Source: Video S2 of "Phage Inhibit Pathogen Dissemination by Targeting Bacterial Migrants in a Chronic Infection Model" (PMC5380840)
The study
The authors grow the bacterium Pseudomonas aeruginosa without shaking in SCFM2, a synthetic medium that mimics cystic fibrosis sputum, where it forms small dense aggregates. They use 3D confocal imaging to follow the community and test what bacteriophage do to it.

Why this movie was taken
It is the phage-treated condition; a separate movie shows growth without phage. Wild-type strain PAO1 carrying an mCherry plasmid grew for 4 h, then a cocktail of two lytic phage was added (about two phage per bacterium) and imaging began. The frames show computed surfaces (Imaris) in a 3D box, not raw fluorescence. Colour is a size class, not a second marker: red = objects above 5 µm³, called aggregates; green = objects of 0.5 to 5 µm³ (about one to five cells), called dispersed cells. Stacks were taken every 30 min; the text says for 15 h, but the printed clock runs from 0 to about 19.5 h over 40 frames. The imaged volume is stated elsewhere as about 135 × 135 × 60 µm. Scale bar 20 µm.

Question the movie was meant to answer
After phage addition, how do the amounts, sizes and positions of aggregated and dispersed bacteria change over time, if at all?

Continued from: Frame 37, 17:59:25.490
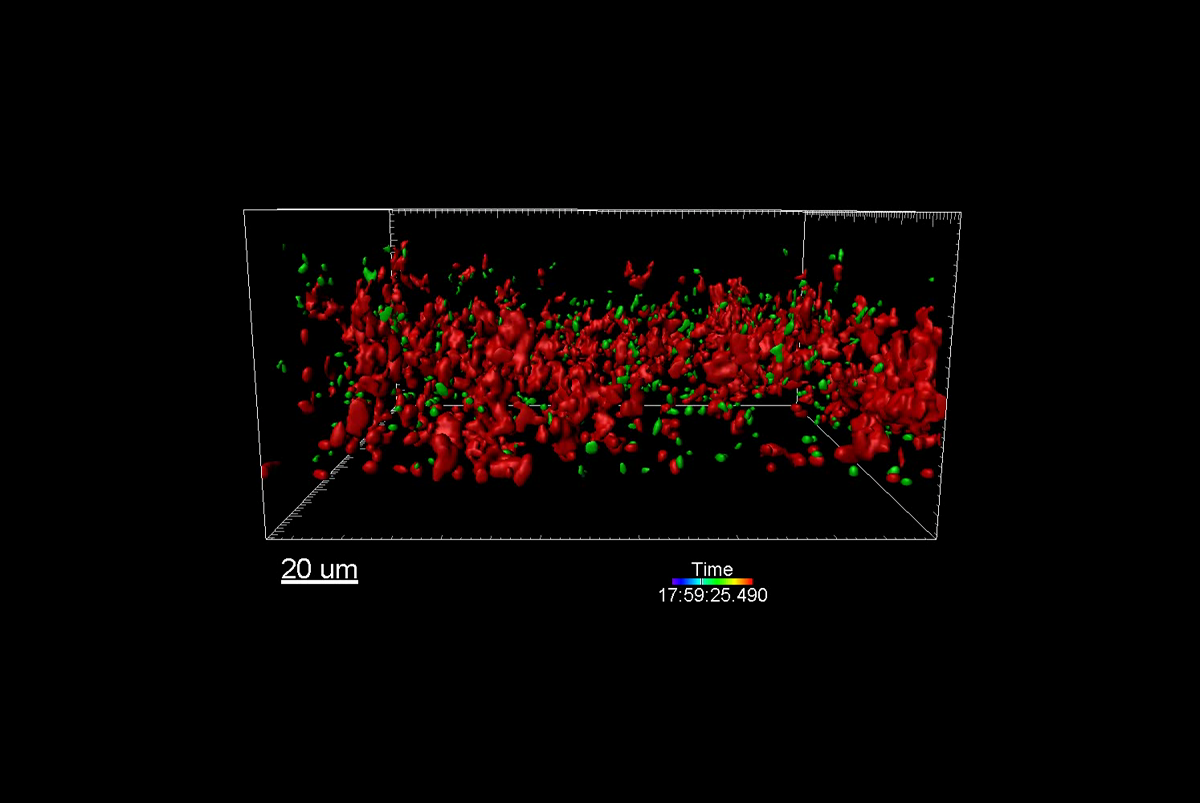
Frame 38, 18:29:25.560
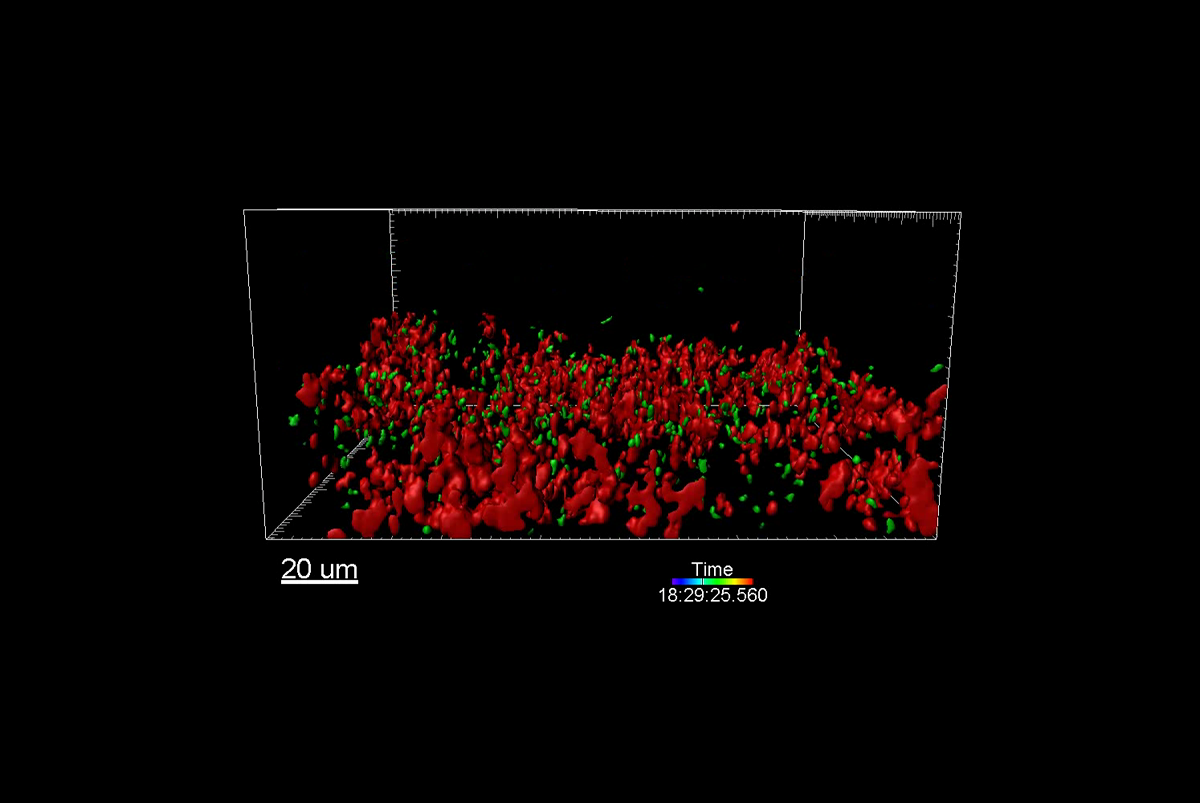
The community keeps the aggregates that reappeared by 18 h, but it now appears lower as a body by roughly 10 to 15 µm. Both edges of the band drop together: the upper medium empties and the strip beneath fills with aggregates down to the imaged base. As with the earlier whole-field shifts, a focus change explains this better than killing from above. The persistence of a dense band shows the rebound was not a one-stack flicker, but it does not tell whether the aggregates lost before it had lysed or moved away.

Large, branching aggregates now crowd the near side, where fewer lay before. Contact, merging surfaces or arrival from outside must contribute, since one division could not build them; flat faces suggest some are cut by the volume's edge. The joined mass at the right opens into separate clumps.

Dispersed cells remain common within the band but nearly vanish above it, mostly because the whole field is displaced. Neither population shows phage clearance.

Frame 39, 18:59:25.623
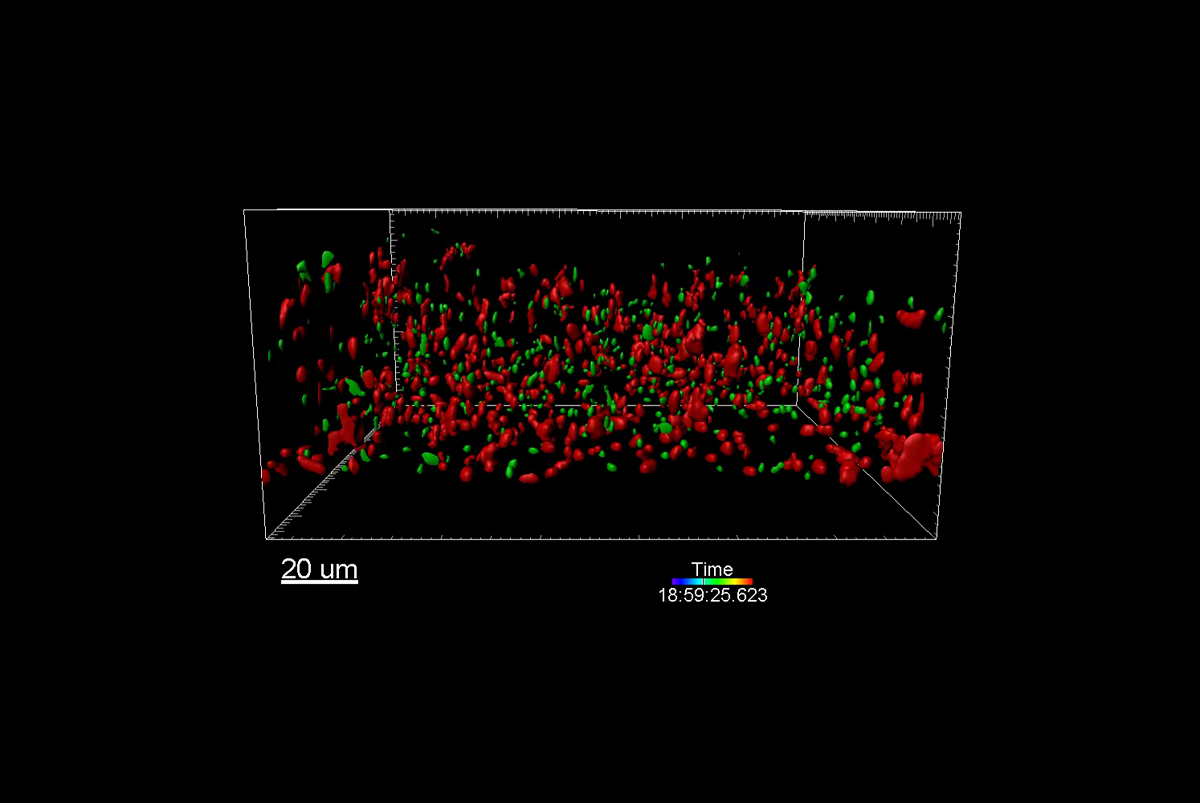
The community opens up within half an hour, losing most of its large joined aggregates but not its overall population. It also appears higher by roughly 10 to 15 µm, and its lower edge returns to the height it had at 18 h, so the last drop is best read as a passing focus change.

A shift alone cannot explain why the branching masses on the near side give way to small, separate, mostly oval aggregates, or why projected aggregate area falls by about two fifths. Those masses may have left the volume, been pulled apart by flow, or been merged surfaces that now resolve individually because the signal is less dense. Rapid lysis is possible, but a large lobed aggregate persists in the right corner and many small ones survive. The dense rebound thus lasted only two stacks.

Dispersed cells are more evident than at any earlier time and spread through the band's full depth. Some could be shed daughters or lysis remnants, but less overlap also exposes them.

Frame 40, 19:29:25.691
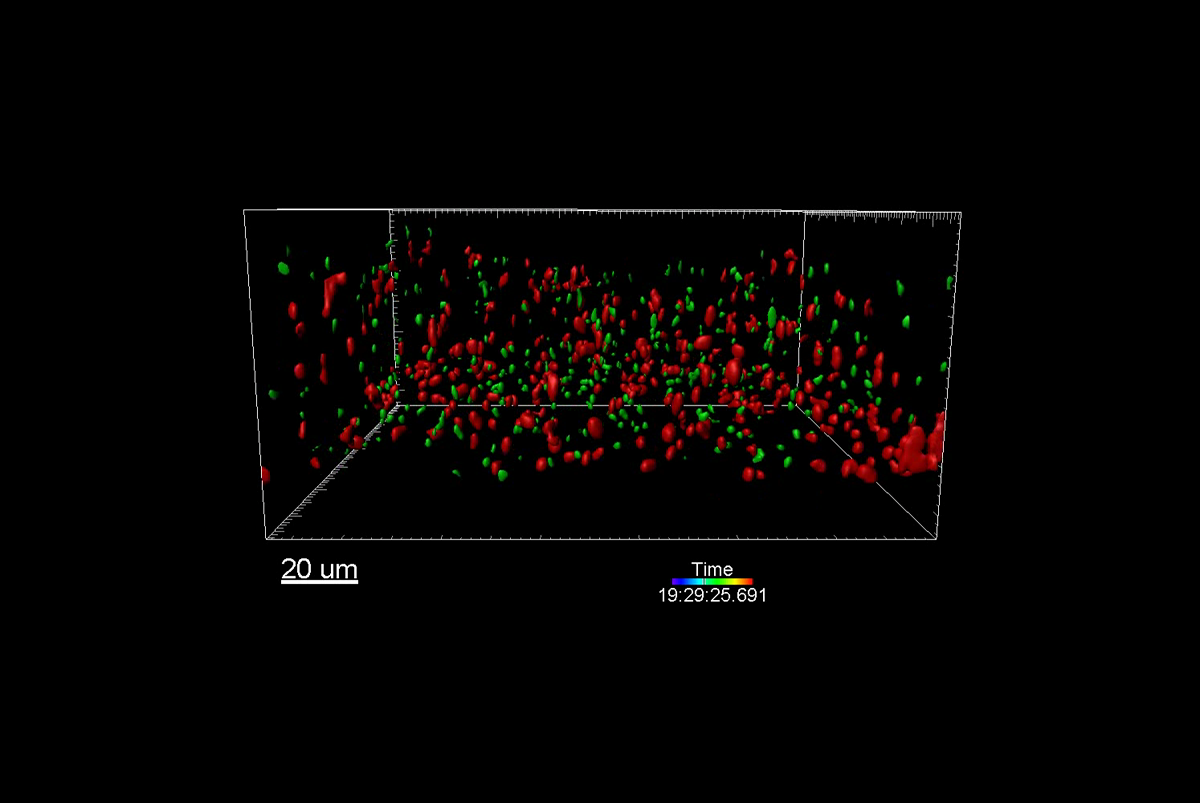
The community keeps thinning, now without shifting as a body: the band's lower and upper edges stay at about the same height while gaps widen throughout it. Aggregates become fewer and more widely spaced, and a large branching one near the left base is gone. Dispersed cells stay about as common, so they form a larger share, but they do not multiply enough to account for the missing aggregates as simple break-up. Lysis, departure from the volume or weaker mCherry could each contribute; the earlier abrupt rebound makes a firm reading of killing unsafe.

The large lobed aggregate in the right corner persists, as do many small rounded ones, so any loss is partial. Some survivors may be shielded within polymer and packed neighbours, or resistant, but these surfaces cannot tell which. After more than 19 h with phage, both populations remain: the movie shows large fluctuations and late thinning, but not eradication. The untreated culture, filmed on the same clock, now holds roughly four times the projected aggregate area and a thick cloud of dispersed cells above it. That contrast fits phage limiting the community, although each condition is shown by a single field.

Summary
*P. aeruginosa* grows here as small clumps, probably held by polymers and by daughters that do not separate, in a layer that seems to rest on the dish floor, with free cells alongside. Lytic phage should burst infected cells and erase their mCherry surfaces. Dispersed cells fall by about half within the first half hour, but the untreated culture loses a similar share. Between about 2.5 and 6 h aggregates multiply and pack into a dense band, which division without separation probably explains in part. Projected aggregate area then stays on a plateau to about 14 h, while dispersed cells dwindle to their fewest near 11.5 h. The whole-field drops and lifts between 6 and 11.5 h are most likely focus changes; local stirring is separate and real. The band loosens from about 14 h and loses about three quarters of its projected area by 16.5 h. At 18 h biomass rebounds about fourfold, too fast for growth, then thins again. By 19.5 h mostly small, separate aggregates and many dispersed cells spread through much of the depth, with one large lobed aggregate in the right corner.

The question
The movie answers partly. Aggregates outlast phage: they are present at 0 h, far more numerous at 7 and 11 h, and still present at 19.5 h. The untreated movie, on the same clock, gives the needed comparison. Early on phage show no visible cost: from 4 to 5.5 h the treated field is the denser one. From 6.5 h the untreated field overtakes it and holds roughly one and a half to two times its projected aggregate area until 14 h, and more later. At 11 to 11.5 h dispersed cells in the untreated field rise several-fold and form a lasting cloud above the aggregates; the treated field shows no such burst then. Its dispersed cells become common only after 18 h. Phage may therefore cap growth and prevent or delay dispersal, but lower biomass alone could delay dispersal too. Early dispersed-cell loss cannot be credited to phage. Late amounts are unreliable because of the 18 h rebound, vertical positions must be read relative to the floor, and each condition is one field.

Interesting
1. The treated community misses the dispersal burst seen without phage at 11 to 11.5 h. Phage could kill released cells, keep density below a dispersal trigger, or hold the community at an earlier stage. Moderately sure of the contrast, unsure of the cause. Test with replicate fields, heat-killed phage, labelled phage and a lysis dye, and an untreated culture matched for biomass.

2. The community shifts up and down by 4 to 15 µm, yet its lower edge returns to the same height, floor-level clumps keep their sideways position, and the untreated field is also displaced between about 6 and 11 h. Focus change is much likelier than a moving polymer network. Fairly confident. Check stage and autofocus records, and use fixed floor beads beside suspended ones.

3. Aggregates decline steeply from 14 to 16.5 h, then biomass returns abruptly at 18 h. The untreated field stays dense throughout, so ageing alone or a shared imaging fault is unlikely; the clock's 30 s step after 16.5 h is in both movies and leaves the untreated field unchanged. Partial lysis followed by arrival of surviving material from outside the volume fits best, but a changed surface threshold is possible, since one untreated frame has its two size classes swapped in colour. Confident that growth alone cannot explain the jump; the untreated field also jumps faster than division near 6 h. Check raw intensities, image a wider field, count viable cells and test survivors for phage resistance.

